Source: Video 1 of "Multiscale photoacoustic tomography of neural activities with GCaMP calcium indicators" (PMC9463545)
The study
The authors test whether photoacoustic (PA) imaging, which detects ultrasound emitted after tissue absorbs laser pulses, can follow neural activity reported by the calcium indicator GCaMP in flies and mice.

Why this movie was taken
It compares PA and fluorescence recordings made together in a living, head-fixed Drosophila expressing GCaMP5G in cholinergic neurons. The cuticle over the brain was removed. Ethyl acetate odor is puffed onto the antennae for 5 s. Left: grey is normalized PA amplitude, a structural view of the fly (mostly cuticle pigment); the green patch is normalized GCaMP fluorescence in the antennal lobe region (488 nm excitation; GCaMP is brighter and absorbs more when calcium rises). The red dashed circle appears to mark the PA recording site. Right: fractional signal changes over time, PA yellow, fluorescence green; the grey bar marks odor. Scale bar 150 µm; trace scales 5% and 5 s. Printed clock runs from 0.11 to 16.61 s. Identified by file order; Video 2 is the intact-cuticle counterpart.

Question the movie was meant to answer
Do the PA and fluorescence signals in the antennal lobe region change around the odor puff, and how do their time courses compare?

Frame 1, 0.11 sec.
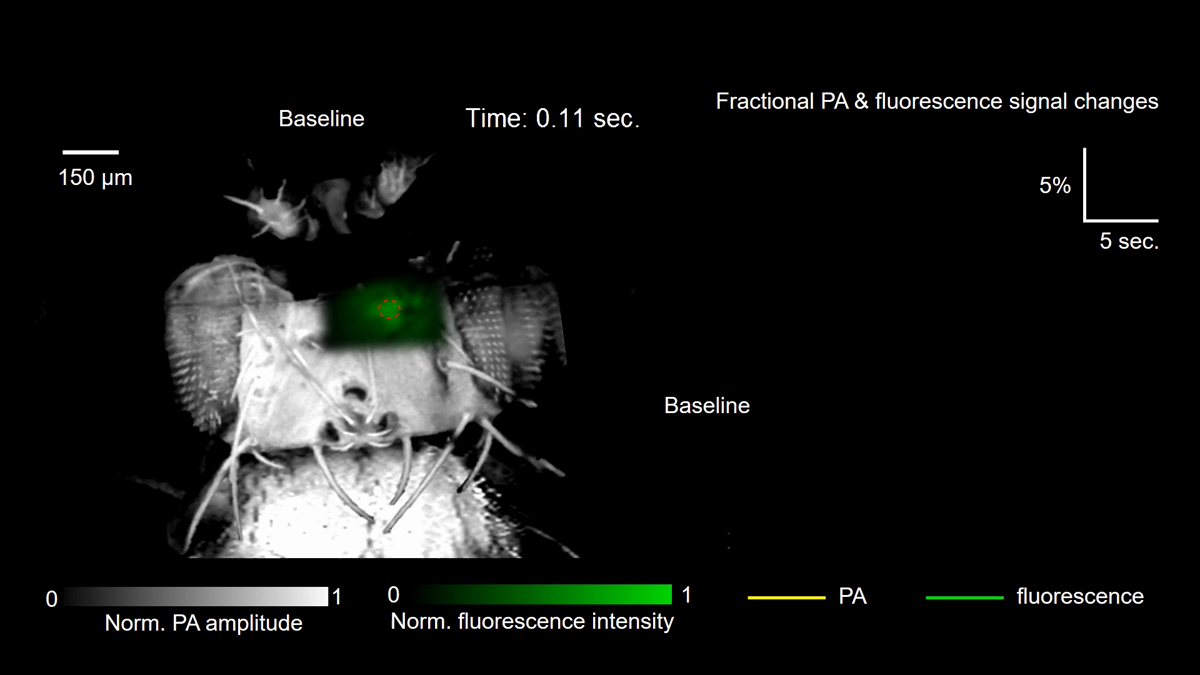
The fly's first olfactory relay is at rest here, before any odor has arrived. Odorant receptor neurons in the antennae, at the front of the head, send axons into the antennal lobes, where they release acetylcholine onto projection neurons within glomeruli. Most projection neurons are themselves cholinergic, so GCaMP5G should report calcium in both the incoming axon terminals and the output cells. The local interneurons that restrain them are mostly GABAergic and largely unlabelled.

Spikes open voltage-gated calcium channels, and acetylcholine receptors depolarize the projection neurons. Calcium bound by GCaMP5G makes it absorb more 488 nm light and fluoresce more, so one binding event should raise both fluorescence and the PA signal. Ethyl acetate, a food-related ester that activates several receptor types in other work, will test this.

Pigmented cuticle, the compound eyes, bristles and thorax dominate the PA view, while GCaMP fluorescence is shown only in the opened region between the eyes. It is dim overall and somewhat stronger around the marked recording site, which probably reflects resting calcium, spontaneous firing and denser labelled neuropil, though these cannot be separated in one frame. No trace has been drawn yet, so the stability of this baseline is still unknown.

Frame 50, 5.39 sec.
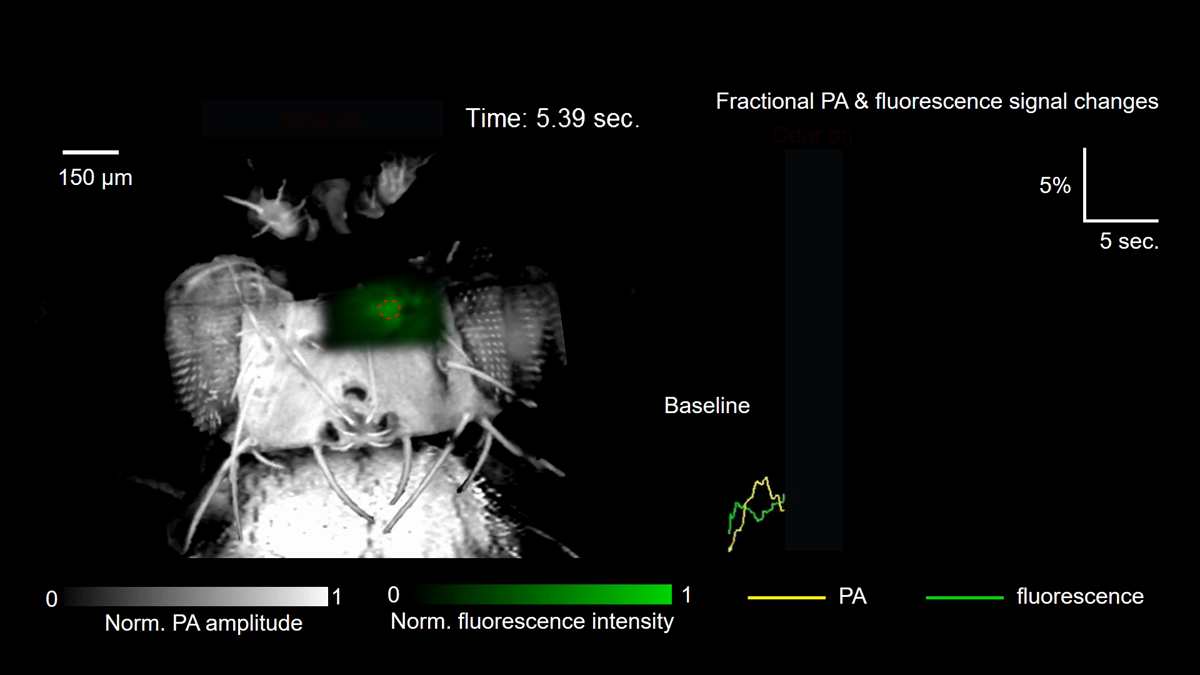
The antennal lobe neurons show no clear odor response yet: the odor period is only now beginning, and the GCaMP patch looks unchanged. Both readouts nevertheless wander during baseline. PA climbs by about 5% until roughly 3.6 s, then gives back nearly half, while fluorescence stays within about 2–3%, rising, dipping and recovering.

Both rise in the first second, but after that they are often opposed: fluorescence falls while PA is still climbing, then rises as PA drops. If one calcium change in the same neurons were driving both, calcium-bound GCaMP should push them the same way. Spontaneous firing of receptor and projection neurons, known from other work, may add small fluctuations, but the PA excursion is more probably brain movement, varying laser energy or detection noise. The methods may also sample different tissue volumes.

A convincing odor response must therefore exceed this wander and move both signals together. Ethyl acetate must still reach the antennae and open receptor channels before receptor axons can excite the lobe.

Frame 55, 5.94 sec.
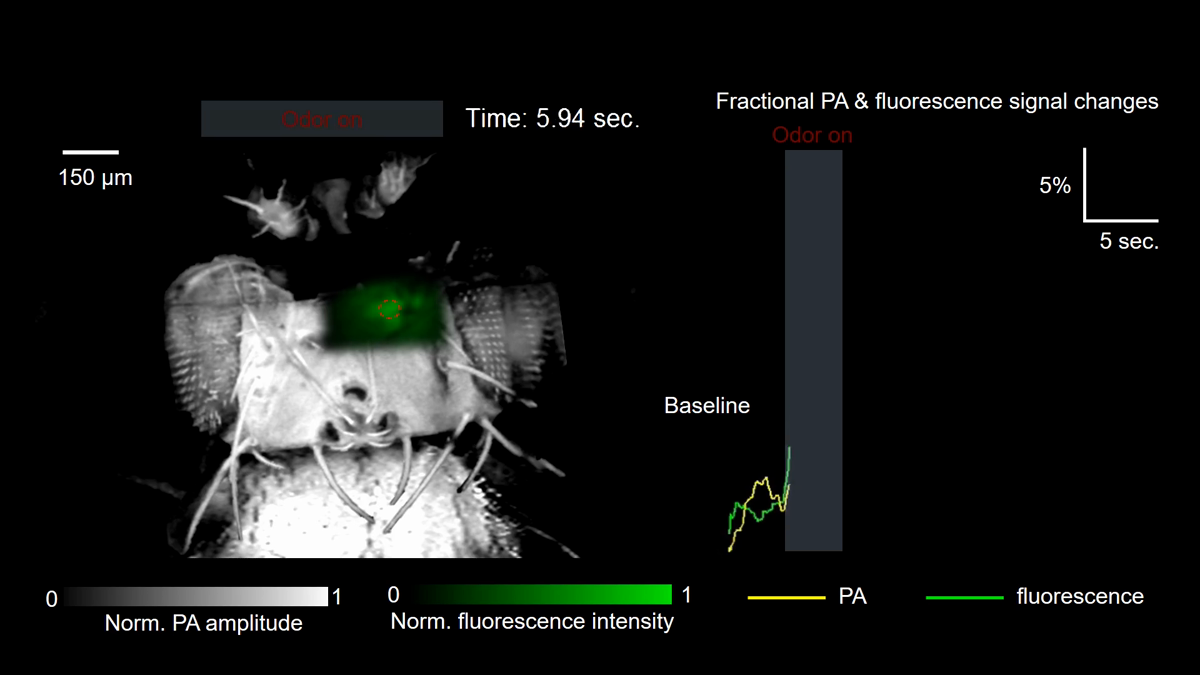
The antennal lobe's cholinergic neurons may be starting their odor response. Fluorescence climbs about 3% in roughly half a second, steeper than its earlier drift and past its baseline peak. PA turns upward too, by about 2%, but stays just below its own baseline maximum, so only fluorescence has so far clearly outgrown the wander. That both now rise together, where they were often opposed before, favors a shared calcium source.

Ethyl acetate has probably reached the antennae, opened receptor channels and driven receptor axons to release acetylcholine onto projection neurons. The start is hard to date, however. The fluorescence trace turns up just as the odor bar begins, leaving almost no time for odor to travel, and the GCaMP patch has not yet brightened beyond its baseline scatter of about 1.4%. The plotted trace may therefore be smoothed across the onset, which would make the neurons look earlier than they are. Puff-induced brain movement could also mimic a shared rise and is not excluded. With the patch unchanged, which glomeruli respond cannot be told.

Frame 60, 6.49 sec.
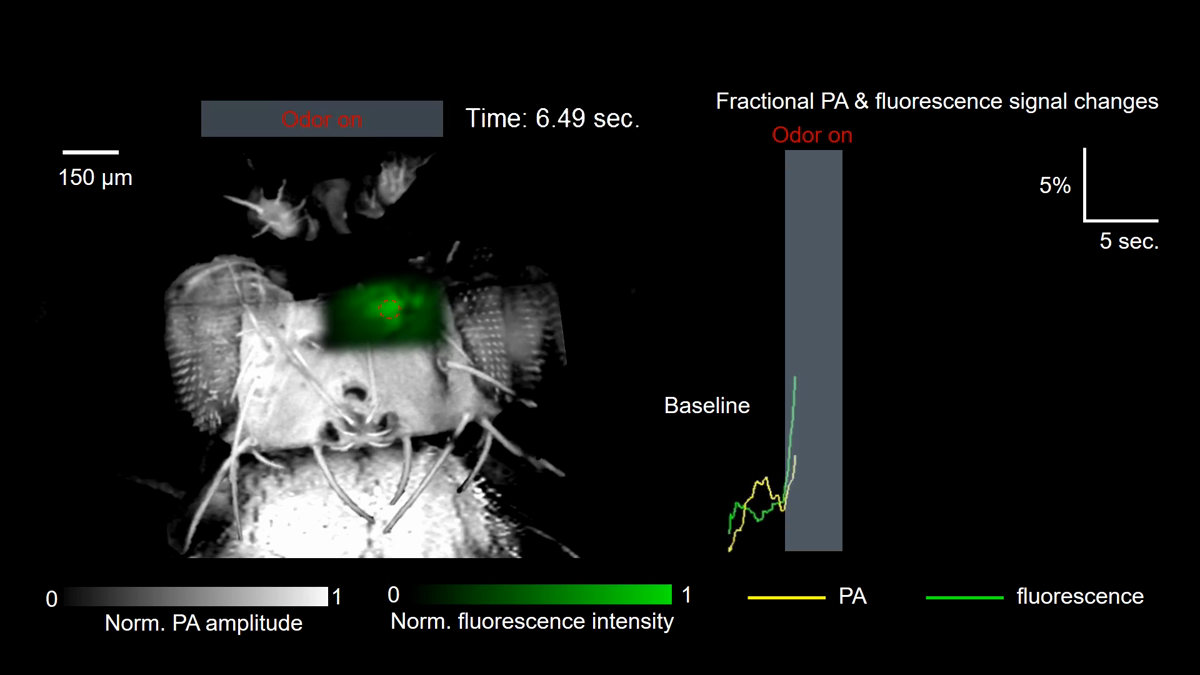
The antennal lobe's cholinergic neurons are now in a clear odor response that both readouts share. Fluorescence gains about another 5%, to roughly 8–9% above its level at odor onset, and PA gains about 2%, finally passing its baseline peak. The GCaMP patch, still unchanged at 6.0 s, starts to brighten at about 6.2 s, at the recording site and in neighbouring neuropil together, so calcium has probably risen across much of the visible region within less than a second of odor onset. Scattered light could spread the signal, and single glomeruli are not resolved. The displayed patch brightens by about 40%, far more than the trace, so its scale cannot be read as the same fractional change.

Continued ethyl acetate input probably keeps receptor axons firing and releasing acetylcholine, so calcium accumulates in their terminals and in projection neurons faster than it is cleared. Neither signal has peaked.

PA has risen a little under half as much as fluorescence. Calcium-insensitive absorbers could dilute its fractional change, and brightness gains from quantum yield as well as absorption, but PA could equally be following the same rise later. The shared rise strengthens the calcium reading, but brain movement is not strictly excluded.

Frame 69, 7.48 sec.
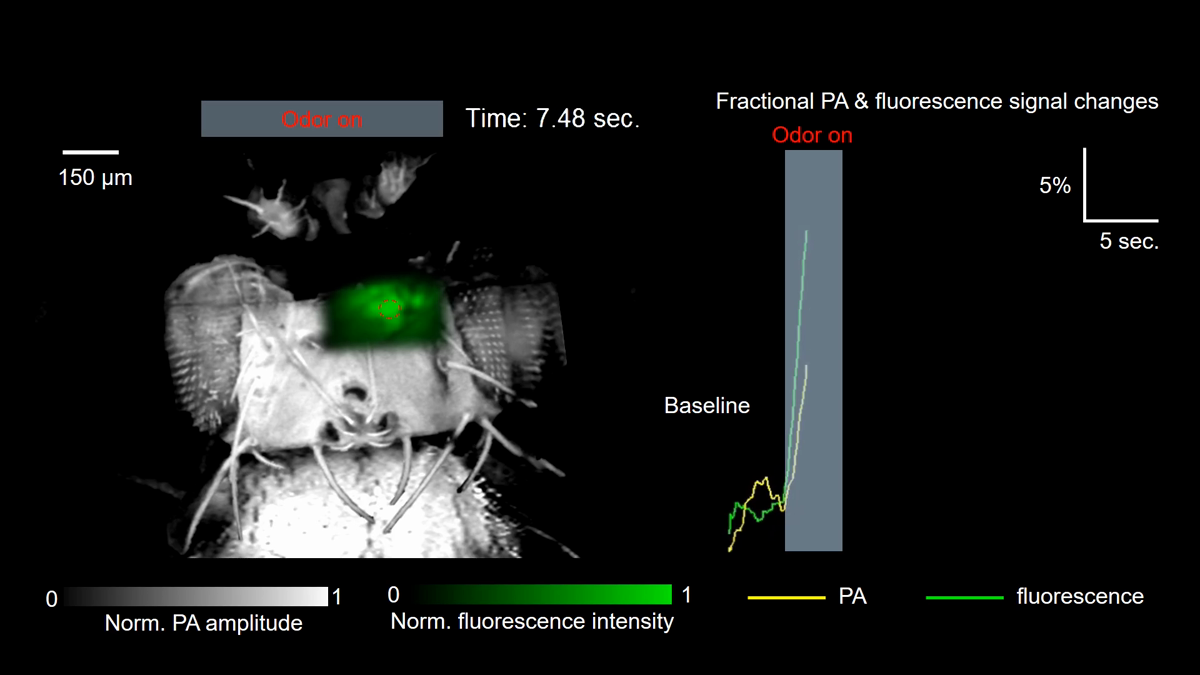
The antennal lobe's cholinergic neurons are still accumulating calcium about two seconds into the odor. Fluorescence climbs a further 10% or so, to roughly 18–19% above its level at odor onset, at nearly the same rate as before. PA adds about 6%, reaching roughly 10%, about twice its baseline wander, so its response now stands on its own. GCaMP brightens further at the recording site and in neuropil beside it. The largest displayed gain lies just in front of the circle and toward the midline, although the circle itself is now close to the top of the display scale, so its gain may be understated.

A rising signal need not mean rising firing. In other work, projection neurons respond strongly to the onset of receptor input and then fall to lower rates, through synaptic depression and facilitation together with inhibition of receptor-axon terminals (PMC8568954). Sustained firing with slow calcium clearance, or slow odor build-up, probably keeps the total climbing.

PA now gains about 0.6% per 1% of fluorescence, more than earlier, so the ratio is not fixed, as simple dilution would require. PA only now reaches the 10% that fluorescence passed about 1 s ago, so it is probably trailing the same rise; baseline drift or different sampled volumes could add to this.

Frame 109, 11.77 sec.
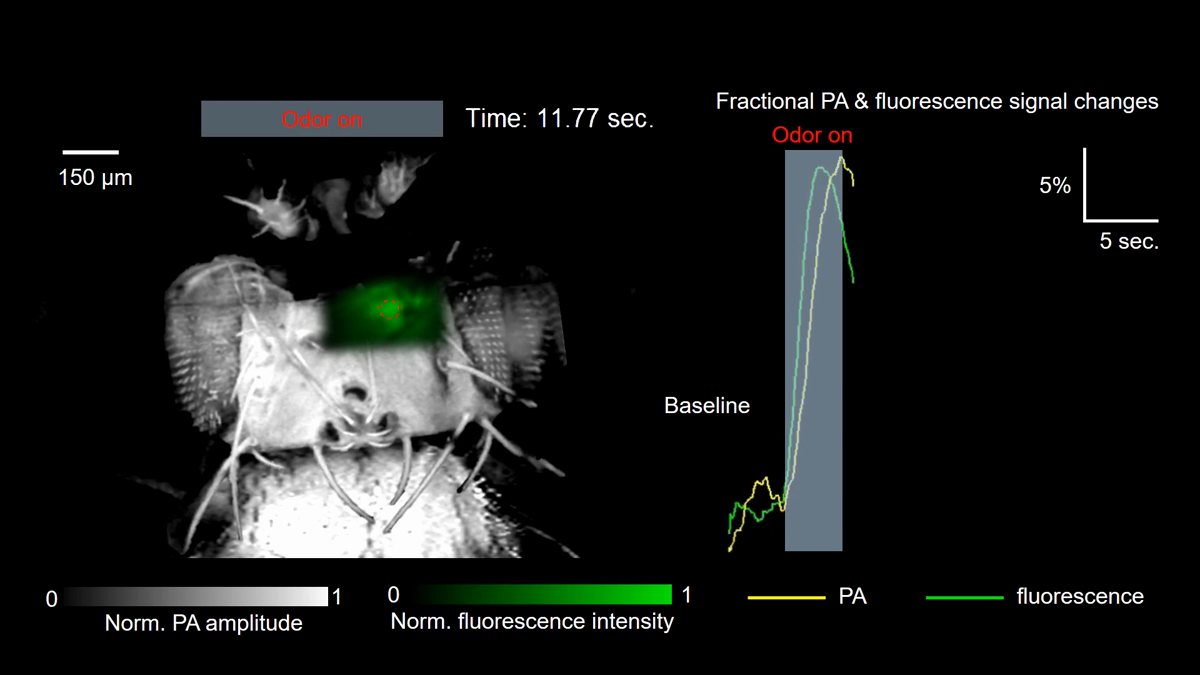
The antennal lobe's cholinergic neurons appear to have passed their calcium peak while odor was still present. Fluorescence tops out near 23% above its onset level at about 8.6 s, then turns down before the odor bar ends near 10.6 s; the printed odor label stays on longer. It is now around 15%. The GCaMP patch also peaks near 8.6 s, and by now has lost more than half of its brightening both at the recording site and beside it, so the turn-down is shared across the region. Receptor adaptation, depressing receptor-axon synapses and GABAergic inhibition probably cut calcium entry below the rate at which pumps and exchangers clear it. Bleaching is less likely, since baseline showed no comparable fall.

PA keeps climbing while fluorescence falls, peaks just as high about 2 s later, near odor offset, and has since lost only about 1.5%. Because PA reaches the same height, dilution by calcium-insensitive absorbers is not needed to explain its smaller early rise; much of that gap was lag. Calcium binding changes the same molecules for both readouts, so indicator kinetics alone cannot explain this delay. Different sampled depths, heavier smoothing of PA or brain movement might.

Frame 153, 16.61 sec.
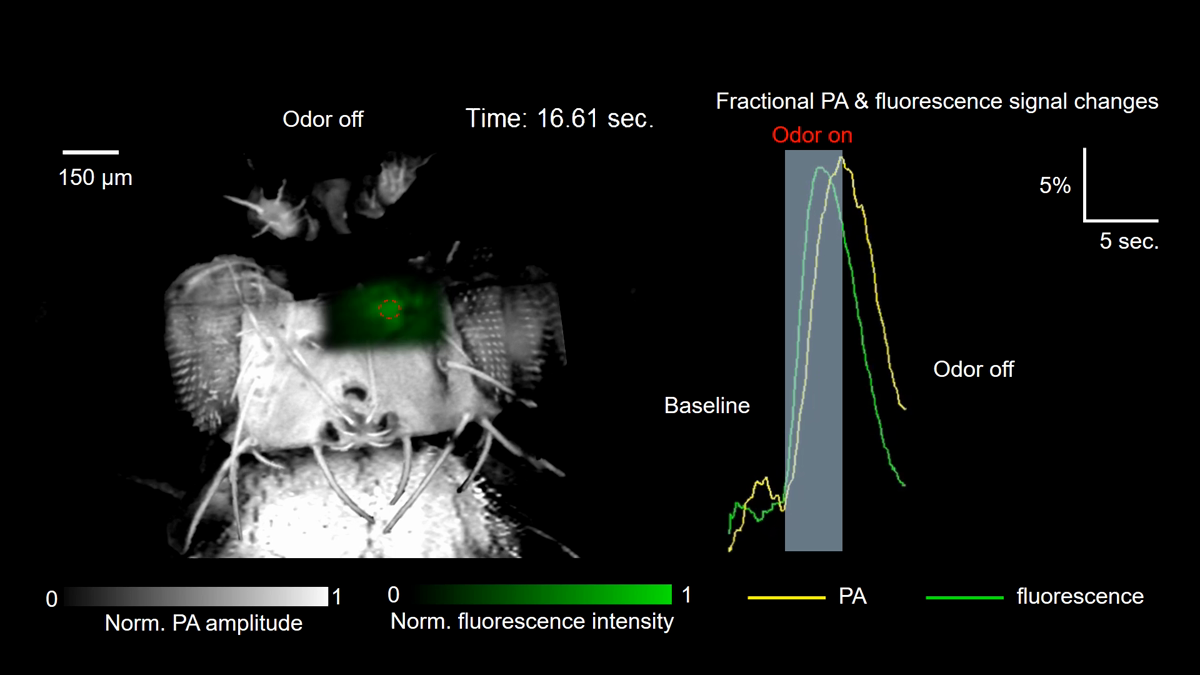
The antennal lobe's cholinergic neurons are recovering: with ethyl acetate off, calcium clears and the network nears rest. Fluorescence falls from about 15% to 1% above its onset level and flattens just above its baseline range. The GCaMP patch fades sooner, back to its pre-odor brightness by about 15 s and then roughly 5% dimmer on the display, so patch and trace disagree slightly about the end point, and a little bleaching, movement or a real undershoot cannot be ruled out. Receptor axons have probably fallen back toward spontaneous firing, letting pumps and exchangers outpace calcium entry. GCaMP-family indicators usually let go of calcium within about a second (PMC5138832), so this several-second decline probably also reflects lingering odor or slow calcium clearance; in other work calcium in receptor axons and projection neuron dendrites outlasts the odor (PMC5960692).

PA falls too, from about 22% to 7%, still above its baseline wander and starting to level. It lags by roughly 1 s at half-rise but about 2 s at peak and half-fall, so a fixed delay fits poorly. A slow-following version of the fluorescence response, with a time constant near 1.5 s, would give almost this pattern. PA may sample slower or deeper neuropil, or its processing may trail; the timing alone cannot separate these. Both readouts report one reversible odor response, with PA slower here.

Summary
The antennal lobe is the fly's first olfactory relay. Odorant receptor neurons release acetylcholine onto projection neurons, and GCaMP5G in cholinergic cells should report calcium in both, mixed together at this resolution. Before odor, PA wandered by about 5% and fluorescence by about 2%, often in opposite directions. After odor onset near 5.4 s both rose: fluorescence was about 3% up by 5.94 s and 8–9% by 6.49 s, probably because calcium entered firing terminals and projection neurons faster than it was cleared. The GCaMP patch itself brightened only from about 6.2 s. Fluorescence peaked near 23% at about 8.6 s, then fell despite continuing odor, probably through adaptation, synaptic depression and GABAergic inhibition. PA peaked near 24% at about 10.5 s, close to odor offset. At 11.77 s fluorescence had fallen to about 15% while PA remained near 22%. By 16.61 s fluorescence was about 1% up and PA about 7% up and falling. The recording continues to 30.58 s: PA came back to about 2% above onset, within its baseline wander, at about 20 s. Both traces then drifted up to about 7–8%, a rise the GCaMP patch does not show, so it is probably drift rather than a second response.

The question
Both signals change around the puff. They start rising within about half a second of odor onset on the traces, reach similar peaks, several times the baseline wander, then reverse. Their time courses differ: PA lags by about 1 s at half-rise and 2 s at peak and half-fall, yet recovers. The movie answers clearly that both change, but only partly how they compare. It shows one trial, without an air-only or calcium-insensitive control, so movement is not excluded and the lag is unexplained. The lag is also not general: in the paper's intact-cuticle recording the two rise together and PA falls about 4 s earlier than fluorescence. The rise shows at 5.94 and 6.49 s, the divergence at 11.77 s, and the recovery at 16.61 s and after. I used the printed clock: on it the odor bar lasts 5.3 s, matching the 5 s puff, whereas the 5 s scale bar would make it 3.8 s.

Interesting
First, fluorescence turns down before the odor bar ends, in the trace and across the patch, which could mean adaptation, synaptic depression or inhibition. In other work projection neurons respond strongly at onset and then adapt (PMC8568954). I am fairly sure of the timing but not the cause. Express GCaMP separately in receptor and projection neurons, block GABA receptors, and measure odor concentration with a photoionization detector.

Second, PA lags by an amount that grows from rise to fall. A slow-following copy of the fluorescence response, with a time constant near 1.5 s, nearly reproduces this, so PA may sample slower or deeper neuropil, or its processing may trail. PA is not inherently slow: in the paper's cross-sectional recording of an opened fly it rises and sags within a few seconds. The lag is clear in this trial; its origin is a guess. Compare depth-matched regions with identical filtering, over repeated trials, and use calcium-insensitive GFP flies as controls.

Third, GCaMP brightens well beyond the recording circle, most strongly just in front of it and toward the midline, and dims there too. Several glomeruli may be recruited, as ethyl acetate activates multiple receptor types in other work, but scattered light could spread the signal and the circle is close to the display maximum. My confidence is low to moderate. Two-photon imaging of identified glomeruli across odor concentrations, with selected receptors silenced, would test this.

